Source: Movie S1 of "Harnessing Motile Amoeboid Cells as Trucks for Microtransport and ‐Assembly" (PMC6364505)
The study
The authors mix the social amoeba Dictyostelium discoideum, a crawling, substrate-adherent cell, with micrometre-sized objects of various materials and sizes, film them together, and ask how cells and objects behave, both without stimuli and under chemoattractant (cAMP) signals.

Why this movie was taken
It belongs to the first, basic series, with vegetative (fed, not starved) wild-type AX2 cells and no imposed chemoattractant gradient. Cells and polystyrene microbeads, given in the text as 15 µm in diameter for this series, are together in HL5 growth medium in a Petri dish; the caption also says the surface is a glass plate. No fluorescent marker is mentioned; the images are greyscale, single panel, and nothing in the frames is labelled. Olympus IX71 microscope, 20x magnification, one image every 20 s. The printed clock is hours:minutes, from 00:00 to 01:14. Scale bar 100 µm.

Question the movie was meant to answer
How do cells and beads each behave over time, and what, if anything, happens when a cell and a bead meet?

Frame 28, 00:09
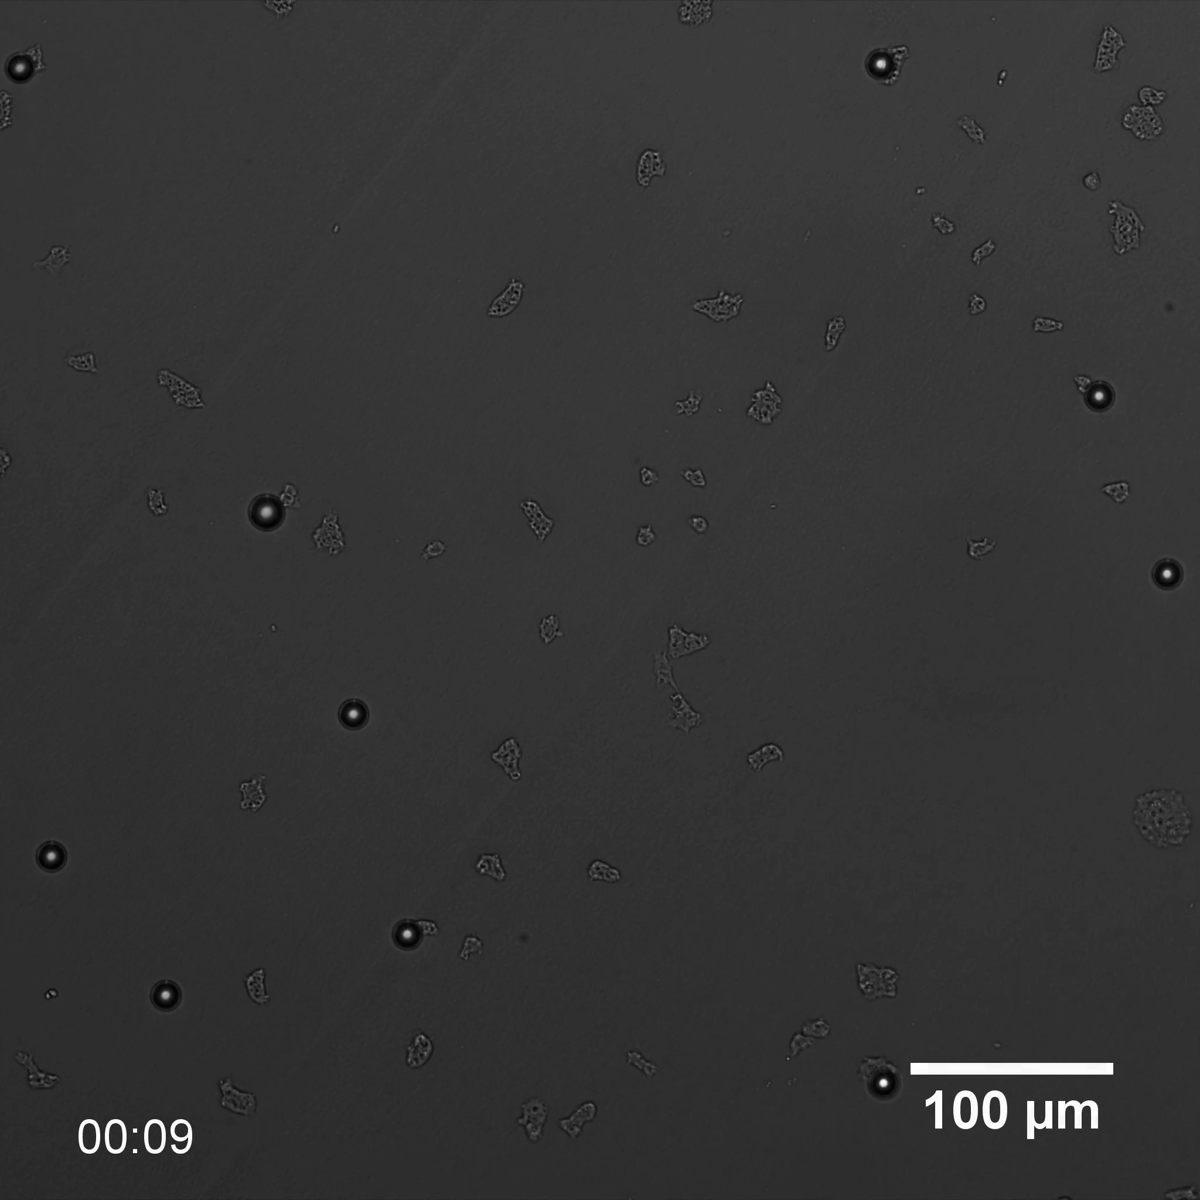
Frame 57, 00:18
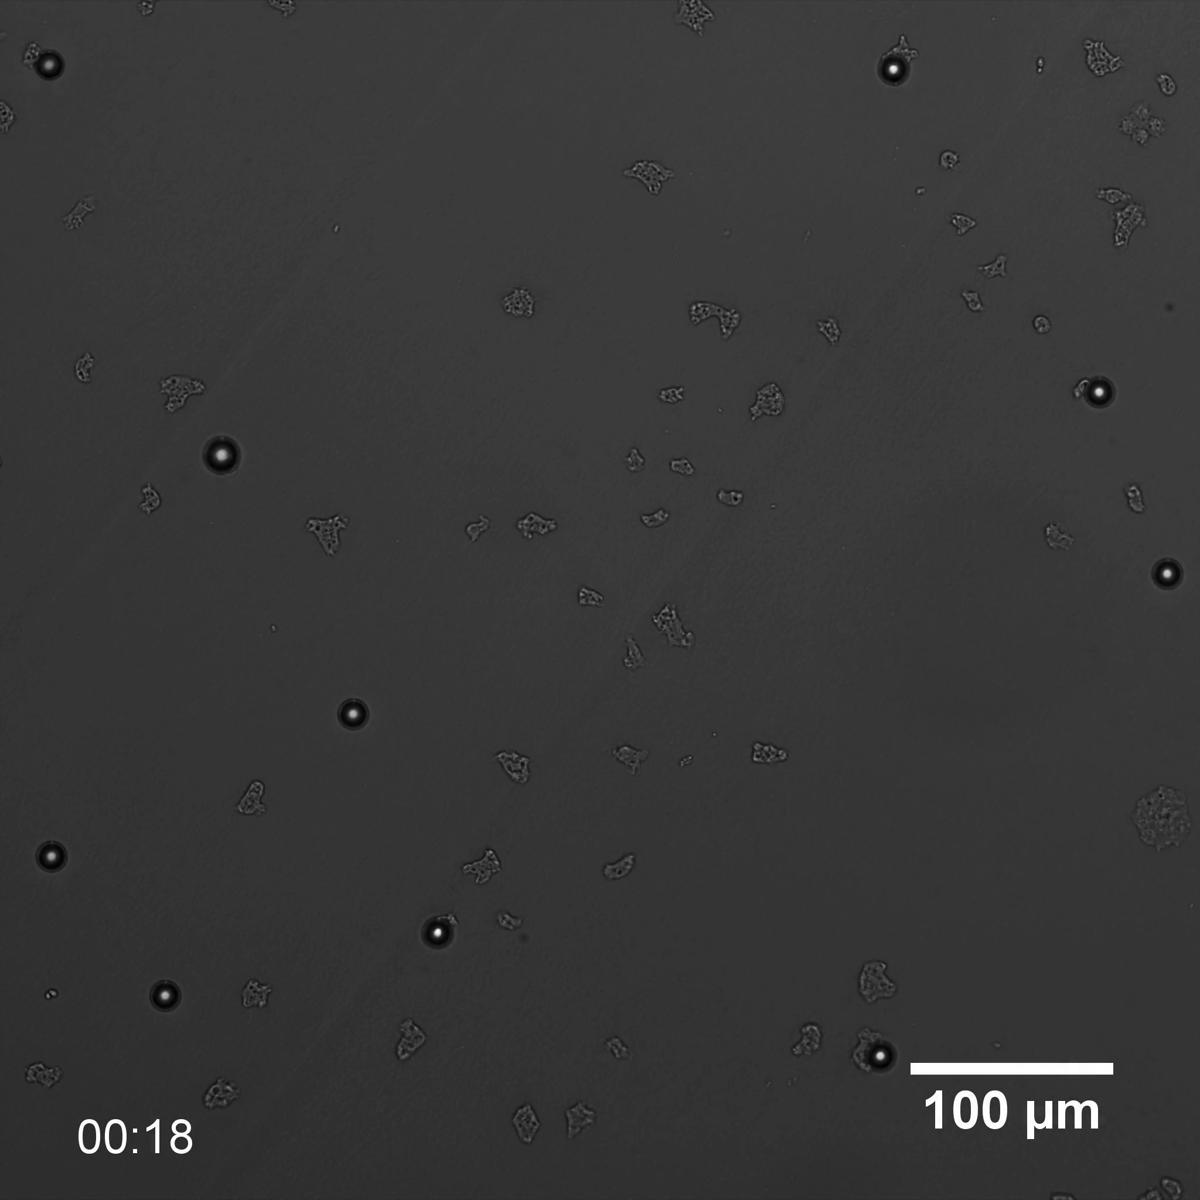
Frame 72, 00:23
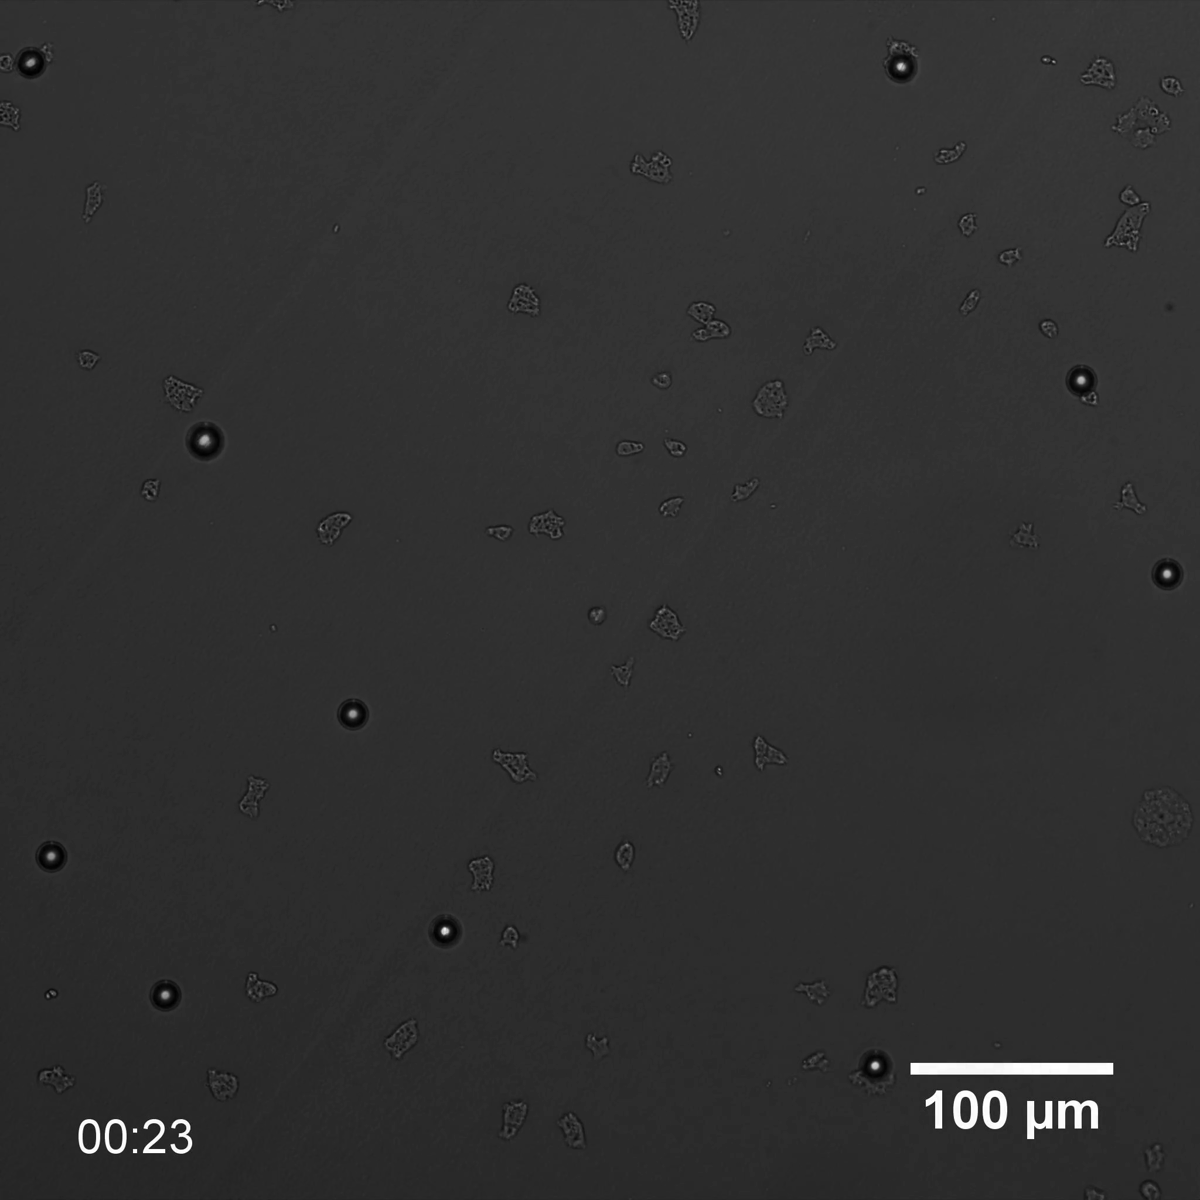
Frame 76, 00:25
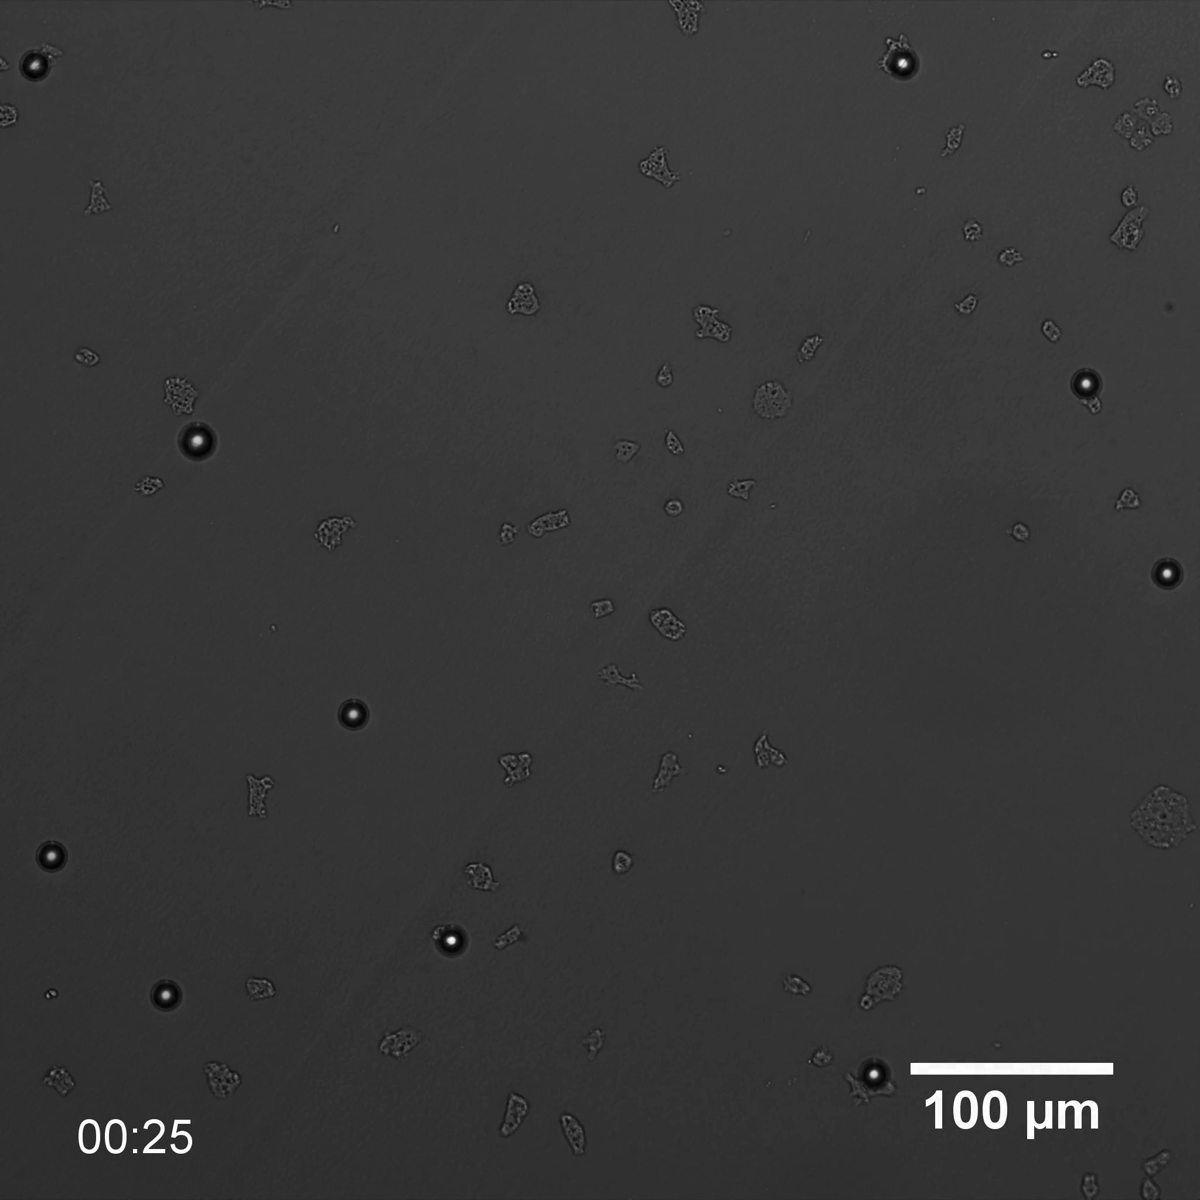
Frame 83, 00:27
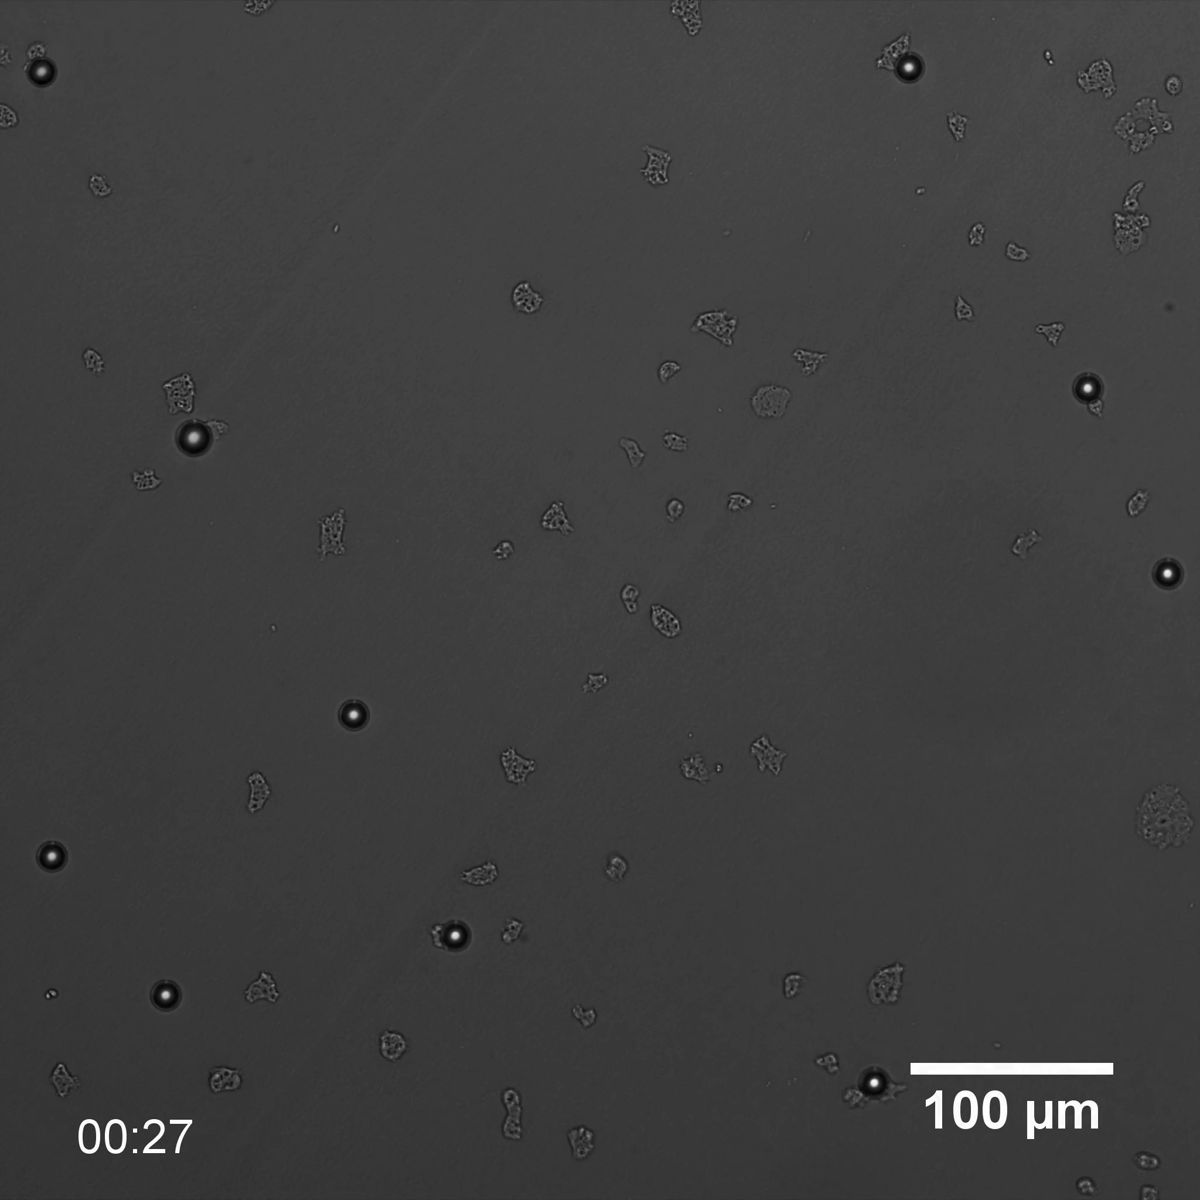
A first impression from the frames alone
One small amoeba takes up a resting bead heavier than itself and carries it tens of micrometres against the background drift, mostly out of sight. Seen: the bead is at rest from about frame 7 to 28. A small cell then abuts it, shows at its upper left by frame 39, and disappears. The bead turns left and up and covers roughly 60 µm of path by frame 89; a small cell shows at its edge again by frame 83. Beads without cells glide rightward or stay still, so drift cannot give this path. Inference: non-specific adhesion plus ordinary crawling is enough to make the cell a carrier, with the cell beneath the bead. There is no gradient and no engineered attachment, so spontaneous cargo transport is the main unexpected behaviour here.

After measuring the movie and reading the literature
Amoeba carries a large bead, as paper reports
A small crawling amoeba touches a resting plastic bead, slips mostly out of sight behind it and moves it about 60 micrometres before a larger amoeba ends up with it; the movie was made to show this kind of transport, and the source paper reports and measures it.

Dictyostelium cells crawl and stick to almost any surface. Here a small vegetative cell meets the largest bead in the field. This bead had glided 8 µm to the right without a cell, then lay still in frames 7-28 (0.8 µm net). The cell touches it at frame 26 and the bead moves from frame 29, first right and up, then left and up. By frame 89 it has gone 60.5 µm net; the smoothed path is 79 µm.

For most of frames 42-78 the cell is hidden, but slivers appear repeatedly at the rim and it re-emerges at frames 79-83. All frames from 40 to 84 were viewed and no other cell joins until the large neighbour makes contact at the end. Stage drift is excluded to frame 89.

The drift control is mixed. Of 11 beads, 6 had a cell at the rim for most of the movie and all 6 moved, by up to 19-89 µm. Of the 5 without a cell, 3 stayed within 3 µm, but 2 glided 28 and 204 µm at 4-5 µm/min, as fast as the carried bead. Displacement or speed alone therefore does not prove carriage, the first 15 µm after contact could include drift, and the paper's statement that untouched beads stay put does not fully fit its own movie. What favours carriage is the turning, leftward path, its onset after contact and the visible slivers. In cell-free movie S2, 339 tracked beads moved a median 0.17 µm in 90 minutes. In S3 one bead rests for 40 minutes and then travels with a cell.

The mechanism is untested here. Bead radius and focus gave no sign of lift, with a measure that was never validated, so 'beneath' is not established. Weight and adhesion were not measured.

After frame 89 the carrier, with the bead pressed against a larger cell, separates by about frame 102 and the bead stays with the larger cell. This is one event; the paper already reports lost cargo picked up by succeeding cells.

The finding is the subject of the source paper. Its caption for this movie says colliding beads are carried along, its text reports 24 successes in 44 collisions and carried-bead speeds near 4 µm/min, and Fig. 1A-C plots an example and the speeds. Our net 4.1 µm/min in frames 41-72 is ordinary. Verdict: real, but already in the source paper, so low interest.

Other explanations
(1) Passive drift, flow or rolling for the whole path: about 4%. For: 2 of 5 cell-free beads glide at 4-5 µm/min, the large bead itself glided 8 µm before any contact, and its first 15 µm after contact is in much the same direction. Against: the left-and-up turning path of frames 39-72, 3 of 5 cell-free beads still, onset after contact. Drift may have helped in frames 28-39. (2) A different, unseen cell does the carrying: about 2%. Against: frames 40-84 all viewed, none joins; identity through the fully hidden frames is still inferred. (3) Stage or focus drift: under 1%. (4) Ingestion: under 1%; the cell leaves with the bead outside it.

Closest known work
PMC6364505 (source; opened): same organism, assay, phenomenon and movie. Left over: this bead is not described individually; the direct hand-over to a larger cell is a variant of its loss and later pick-up; the cell-free gliding contradicts its stationarity statement but is likely passive. PMC13410376 (not opened): nanotube cargo transport between amoebae, a different process. PMC12203475 (not opened): bacterial minicell carriers, a different organism and swimming. Seven searches (six queries returned this source or unrelated work) gave no other Dictyostelium bead-carriage paper in the open collection; follow-up work outside it was not checked.

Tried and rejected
Bead radius and bright-core size as a height proxy: radius 16.46-16.50 px in frames 7-79, core 6.87 to 6.56 px, no clear lift; never shown to detect a known lift, so it neither supports nor excludes a cell underneath. Small-cell speed before loading: the track jumped to the neighbouring large cell, discarded; free-cell tracks from the same call include fragments and were not used. First S3 bar reading (139 px) was wrong, replaced by 83 px. First tracking script gave no output. Bead 10 as a hidden-carrier case: rim texture absent in 99% of frames and a straight path, so treated as drifting; a fully hidden cell cannot be excluded. Earlier statement of onset within one frame of contact was corrected: contact is at frame 26. S4 as a repeat was withdrawn, as single cells cannot be scored.

